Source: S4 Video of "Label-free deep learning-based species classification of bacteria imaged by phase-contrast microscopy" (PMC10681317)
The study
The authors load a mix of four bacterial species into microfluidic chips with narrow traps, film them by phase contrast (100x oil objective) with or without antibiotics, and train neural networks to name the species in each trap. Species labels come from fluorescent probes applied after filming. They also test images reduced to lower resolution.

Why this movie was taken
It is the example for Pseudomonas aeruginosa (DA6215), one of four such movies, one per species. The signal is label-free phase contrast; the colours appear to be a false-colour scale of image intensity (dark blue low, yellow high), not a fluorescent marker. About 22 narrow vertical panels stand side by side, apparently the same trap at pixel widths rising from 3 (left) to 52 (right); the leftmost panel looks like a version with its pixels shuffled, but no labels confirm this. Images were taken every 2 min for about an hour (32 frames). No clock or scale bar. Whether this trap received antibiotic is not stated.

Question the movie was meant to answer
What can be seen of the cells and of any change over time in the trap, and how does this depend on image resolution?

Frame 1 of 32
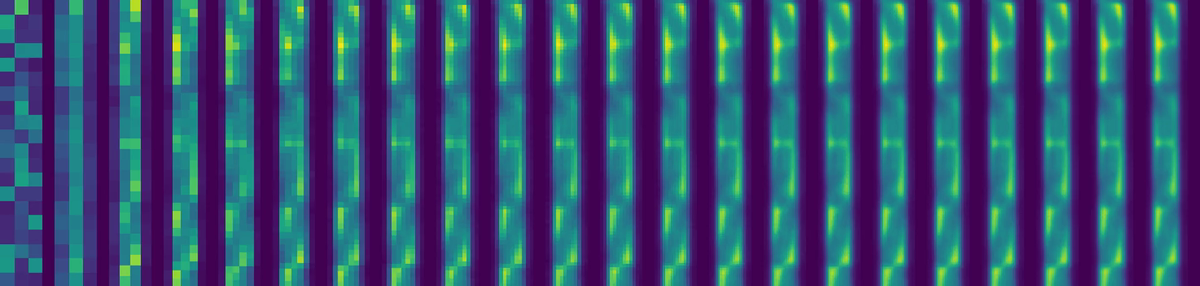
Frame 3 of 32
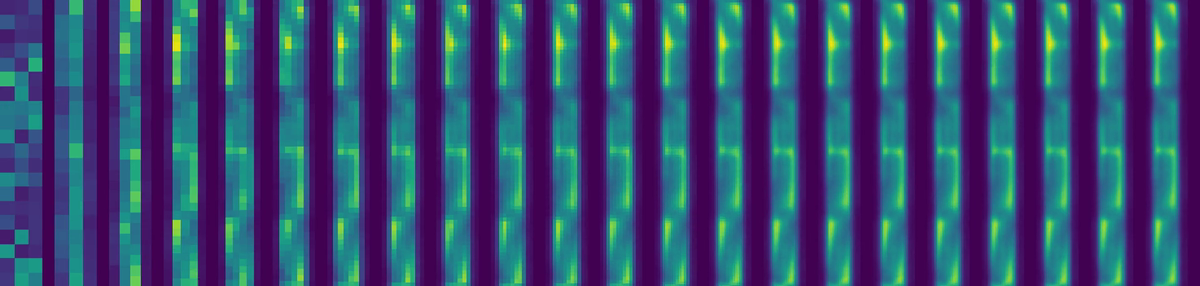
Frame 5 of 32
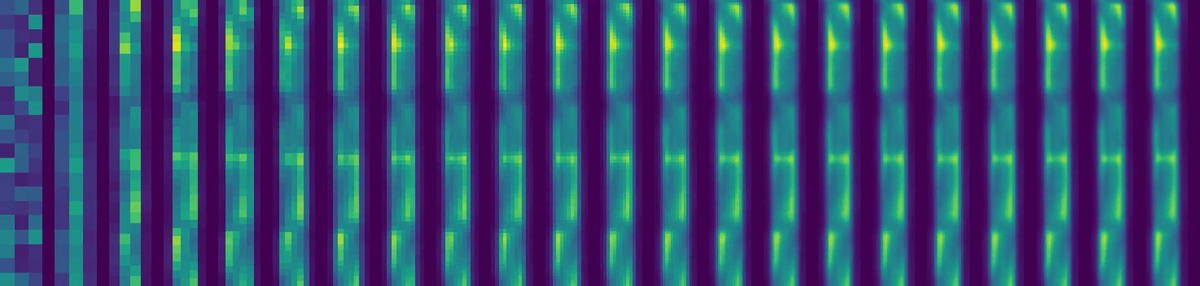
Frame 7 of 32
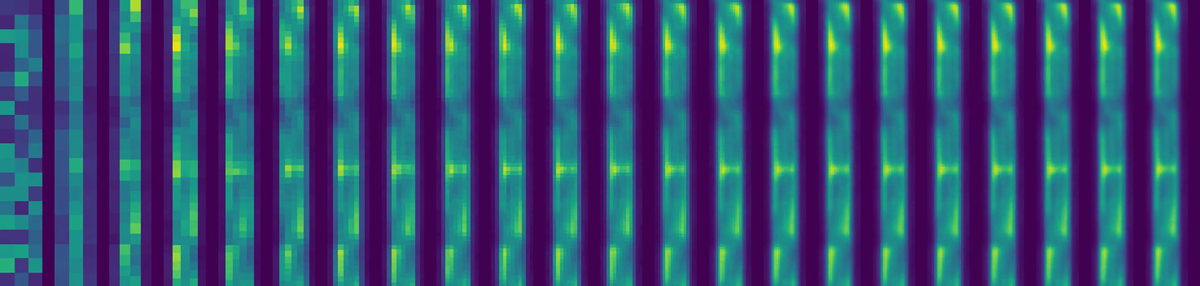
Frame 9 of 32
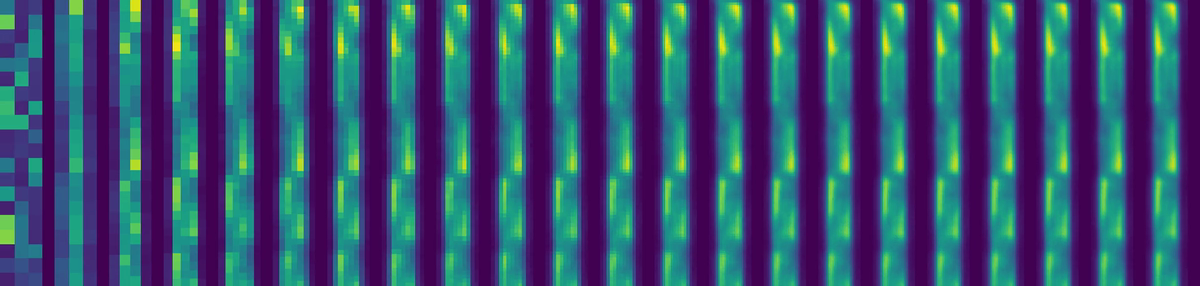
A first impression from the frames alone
Three contacts in one file switch from a full-width band to offset poles, each in one 2-minute step, and the file responds differently each time. Seen: at each contact a bright band across the trap disappears between consecutive frames and leaves gaps on opposite walls with a medium-free stretch between them. The lower file pauses at the first, cells slip back up at the second, and cells above advance at the third. Established: growing rods in confined files build up axial load. Inference: pole-to-pole contacts hold growth stress and fail abruptly by sideways buckling, giving stick-slip motion on top of smooth elongation. The background does not describe this, and it could affect growth-rate estimates and video classifiers.

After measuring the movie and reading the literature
Cells in a bacterial queue suddenly sidestep
In one trap slightly wider than the bacteria, three contacts between queued Pseudomonas cells changed within single two-minute steps, and once most of the queue jumped back towards the closed end.

The movie shows one file of P. aeruginosa held against a stop at the top of a narrow trap and growing towards the open end. Bright patches are medium beside or between cells.

What cannot be tested comes first: there is no force, flow, neighbouring trap or faster sampling, so the cause stays inferred.

All three named contacts change within one 2-min step, but only one of three starts as a clear full-width band. At frames 8->9 that band vanishes into gaps on opposite walls (contrast 65 to 11) and cells below almost stop. At 10->11 the contact near the stop, already partial, gives way and most of the file moves up 5-10 px (z = -11.7 in the upper window). At 22->23 two already offset ends slide further past each other (12 px on one side) and cells above advance modestly. Only the backward jump passes the outlier test. Fixed walls and no repeated frames rule out drift and splicing.

The first contact did not snap without warning: its brightness swung from one wall to the other over frames 4-8, about 8 min, and the file slowed a step before the band was lost.

The jump appears in 1 of 31 steps here and 0 of 89 in three other species' movies, one trap each, so nothing follows about species. Abrupt local appearance changes are not unique: two steps each in E. coli and K. pneumoniae also match poorly. S1 Fig, a second P. aeruginosa trap, shows the same contact switch at 20->21, but its file does not jump back and its tip keeps advancing. That speaks against stored growth load as a requirement, and also against any rule that contact position fixes the response.

The best account is ordinary mechanics: the trap design is 1.25 µm wide, ends in a constriction and carries medium around the cells, and S4/S10 Figs show cells ending up at the stop. Rods that do not fill the width can sidestep, which shortens the file; flow may then push it back. The displacements are seen; flow, overlap absorbing growth and stored stress are untested.

The text passages searched do not discuss this. The nearest paper opened, PMC5938360, reports tilting and sudden pressure release in dead-end E. coli channels; PMC13506060 reports buckling of single-cell chains. What is left is a small case in one trap. It could matter for growth read from file displacement, but the apparent stretch recovers later and the parent method scores cells individually.

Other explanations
A. Growth load stored in pole contacts until they snap (first reader's stick-slip buckling). For: growing file, abrupt last step in 3 of 3 contacts. Against: about 8 min of tilt before contact 1 (the only one of 3 measured for this); S1 Fig shows a switch in a short file with an empty trap beyond and an advancing tip; load was never measured. As main driver about 15%; as a contributor it cannot be excluded.

B. Flow or pressure fluctuation as the trigger. For: a single backward jump, flow towards the stop, and S1 Fig's switch without a jump. Against: three events at three times, each at one contact. Neighbouring traps are not in the file, so the test cannot be run. About 13%.

C. Stage, crop or display artefact. Against: fixed walls and top corner, no repeated frames, stable display maximum. About 1%.

D. Division, lysis or loss of a cell. For: S7 Fig shows a large retraction in a trap the authors describe as under heavy antibiotic treatment; treatment of the present trap is unknown. Against: by eye no cell vanishes across 10->11. Cells were not segmented. About 3%.

E. Active motility. Possible for P. aeruginosa (established knowledge); the file moves as a block. About 3%.

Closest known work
Nearest: PMC5938360 (opened in passages; E. coli mother machine). Same: pressure builds in narrow channels, cells tilt or form several rows, and pressure is suddenly released with length recovery. Differs: dead-end channels, hours of jamming, wall friction, E. coli. Left as new: single contacts changing within 2 min in a flow-through trap, and one backward jump, in one P. aeruginosa trap.

PMC13506060 (opened in passages): single-cell-wide chains, also seen in P. aeruginosa, buckle locally under growth stress; but in liquid crystal, without walls or flow.

PMC5493932 (opened in passages): E. coli aligned in a slit with a filter at its back; cites buckling at closed ends; many cells across.

PMC9584937 (opened in passages): same trap design; growth scored cell by cell in 10-min windows; no contact switching in passages read.

PMC3767764 (Boyer 2011): could not be opened, known from its citation in a check.

PMC2818839 (abstract only): daughter E. coli slide side by side after division on agar.

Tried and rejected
Stage shift at 10->11 (walls and top corner fixed). Repeated or spliced frames (none here; end padding in S1 and S2 Videos). Display rescaling. A rule that contact position decides the response: dropped, as each position has one event here and S1 Fig goes against it. The (0,20) window values of 0.5 and outermost values of 5.5 in a check are search-edge limits and were not used; shifts at 8->9 with correlation 0.17-0.26 were discarded. Apparent stretch after frame 27 turns negative; not interpreted because the zigzag gap closes and windows mix cells.

